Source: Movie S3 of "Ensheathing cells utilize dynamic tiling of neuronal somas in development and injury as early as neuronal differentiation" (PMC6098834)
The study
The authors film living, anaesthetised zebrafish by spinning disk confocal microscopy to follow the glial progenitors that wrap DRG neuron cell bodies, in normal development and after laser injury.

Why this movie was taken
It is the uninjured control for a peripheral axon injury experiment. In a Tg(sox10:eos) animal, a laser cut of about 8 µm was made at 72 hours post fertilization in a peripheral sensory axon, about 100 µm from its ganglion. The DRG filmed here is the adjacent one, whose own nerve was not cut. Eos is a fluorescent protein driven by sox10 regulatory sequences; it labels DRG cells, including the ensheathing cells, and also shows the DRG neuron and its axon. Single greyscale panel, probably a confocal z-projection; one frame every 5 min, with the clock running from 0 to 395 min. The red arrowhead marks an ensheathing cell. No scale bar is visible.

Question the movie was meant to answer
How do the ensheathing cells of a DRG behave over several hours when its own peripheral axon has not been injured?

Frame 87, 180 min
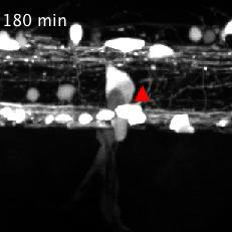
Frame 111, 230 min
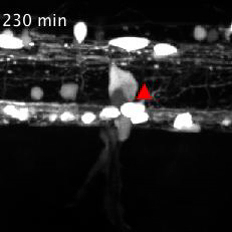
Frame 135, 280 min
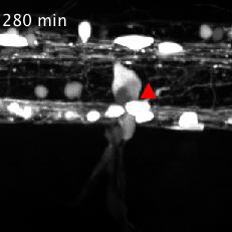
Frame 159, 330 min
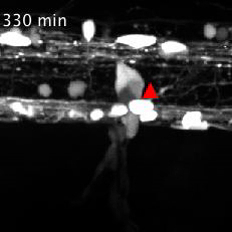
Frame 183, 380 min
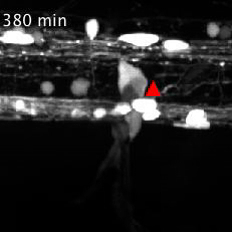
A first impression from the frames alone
A spray of fine branches near the ganglion gives way to one thick, persistent hook. Seen: several thin branches fan out beside the ganglion at about 170-225 min. From about 245-260 min one short, brighter, curved process dominates the same place and stays to 395 min while changing its curve. In some later frames it seems to continue into a long horizontal process farther caudally. Established: oligodendrocyte-lineage processes and neurite tips can try many branches and keep one. Inference: this looks like selection and thickening of one branch, at a time when the ganglion and tracts are fading, so bleaching alone does not explain it. The owner could be the angular cord cell, the long intraspinal process, or the ensheathing cell itself. If it is the ensheathing cell, the 'quiet' control is extending protrusions.

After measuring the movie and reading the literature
Branching tips near ganglion resolve into one hook
At one spot beside one sensory ganglion in a living zebrafish, an old thin cell branch disappears while a new one becomes a short, bright, curved process that lasts to the end of the film; whose process it is cannot be told, but it resembles ordinary spinal cord cell behaviour.

The control movie asks whether ensheathing cells of an uninjured ganglion stay put. The flagged event lies just caudal to the marked cell, where the projection also contains labelled spinal cord glia and neurites. 

Two things the claim needs are missing. The film is one projection, so depth cannot be checked. The arrow covers the foot of the hook: a line from foot to ensheathing cell crosses arrow pixels or fringe in 28 of 28 late images, and only 4 of 28 show a gap near background. No marker identifies the cell.

What is seen, in one event, is a swap of branches. After removal of repeated frames and registration (80 images), a near-vertical branch is present in 35 of 40 images before 200 min and 3 of 40 after. An oblique branch is present in 1 of 30 before 150 min and 40 of 40 from 200 min, and becomes the hook. A third, short-lived branch appears in 6 of 10 images at 200-245 min and then goes. The horizontal thread stays. Stills show a star with a small loop before the hook settles. 'Spray' is generous: branch number is no higher than at some control sites.

The hook brightens about fourfold while the ganglion, tract and long process dim, the largest rise in 236 cord windows. It rises gradually without a jump in the rest of the field. This rules out bleaching and makes arrow movement or compression very unlikely. Slow drift of a pre-existing process into the volume remains possible, because the ganglion shifts 2-3 pixels and ventral somas come into view. The hook also shrinks late, from 66 to 38 pixels.

So the pixels support loss of one branch and gain of a thick one. 'Selection' and ownership are inference. I favour a process inside the cord, of an oligodendrocyte-lineage cell or a neurite (about 65%), because a caudal thread reaches the area of the foot and such behaviour is known there. The ensheathing cell is less likely (about 17%). The control's conclusion is neither overturned nor tested by this.

The paper reports no rearrangement at uninjured ganglia; I found nothing on this structure. Fig. 8 plots other quantities and its control panel seems to be another ganglion. It did not repeat in 3 other movies, of which one was a fair comparison. The nearest work, PMC10198724, already shows oligodendrocytes making many attempts and keeping few. What remains is a single unlabelled example. An arrow-free z-stack would decide the owner.

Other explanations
1. Protrusion of the marked ensheathing cell, about 17%. For: the foot lies beside the arrow and a light line along the arrow's lower edge, possibly an overlay halo, leads toward the cell; the gap is unreadable in most images. Against: gap near background in 4 of 28; caudal thread at the foot.
2. Process carried into the volume by slow z-drift or roll, about 14%. For: ventral somas come into view early, DRG shifts about 2-3 px against the cord. Against: graded rise, intermediate shapes, stable neighbours and no global jump. Slow drift is not excluded without the stack.
3. Unmasking by the arrow, about 2%: its right corner moves only 1-3 px while the hook reaches about 12 px beyond it.
4. Compression fringes or display scaling, about 2% for the hook. They do weaken the branch count. Colour contamination around the hook does not rise with its brightness (25-42 through 260 min, then 4-20).
Bleaching cannot raise one structure about 4-fold while others fall.

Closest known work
Nearest opened: PMC10198724 (passages): zebrafish spinal oligodendrocytes ensheath axons repeatedly and about 80-90% of ensheathments disappear. Same: attempts lost, few kept, in spinal cord. Differs: identified oligodendrocytes; owner here unknown, no axon marker. Left as new: only one unlabelled example beside a DRG.
PMC11150666 (passages): thin, branchy sox10:mRFP processes at 3 dpf gain, keep and lose axon contacts over 90 min. Differs: no hook by a DRG.
PMC7523326 (passages): processes sample axons, some become nascent sheaths. Differs: sheath defined by lumen and length, neither measurable here.
PMC9207214 (passages): oligodendrocyte-lineage processes contact the dorsal root entry zone, 48-96 hpf. Differs: dorsal site; ours is mid to ventral.
PMC5397050 (passages): ectopic DRG projections in tnfa/tnfr2 morphants, 0% in wild type; weighs mildly against a new DRG neurite.
PMC4181976 (abstract only): oligodendrocyte progenitor processes retract on meeting motor root glia; here a process persists.

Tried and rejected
Long process growing in at about 200 min: suspected from stills, but its thread is present in 36 of 40 images before 200 min. Diagonal streaks above the hook as parent: their region does not brighten (23.5 to about 16). Fig. 8b as an arrow-free view: appears to be another DRG. Clear dark gap between foot and ensheathing cell, claimed in my first draft: did not survive measurement. Unusually high branch number: not above control sites. Repetition in Movie 4: not found.

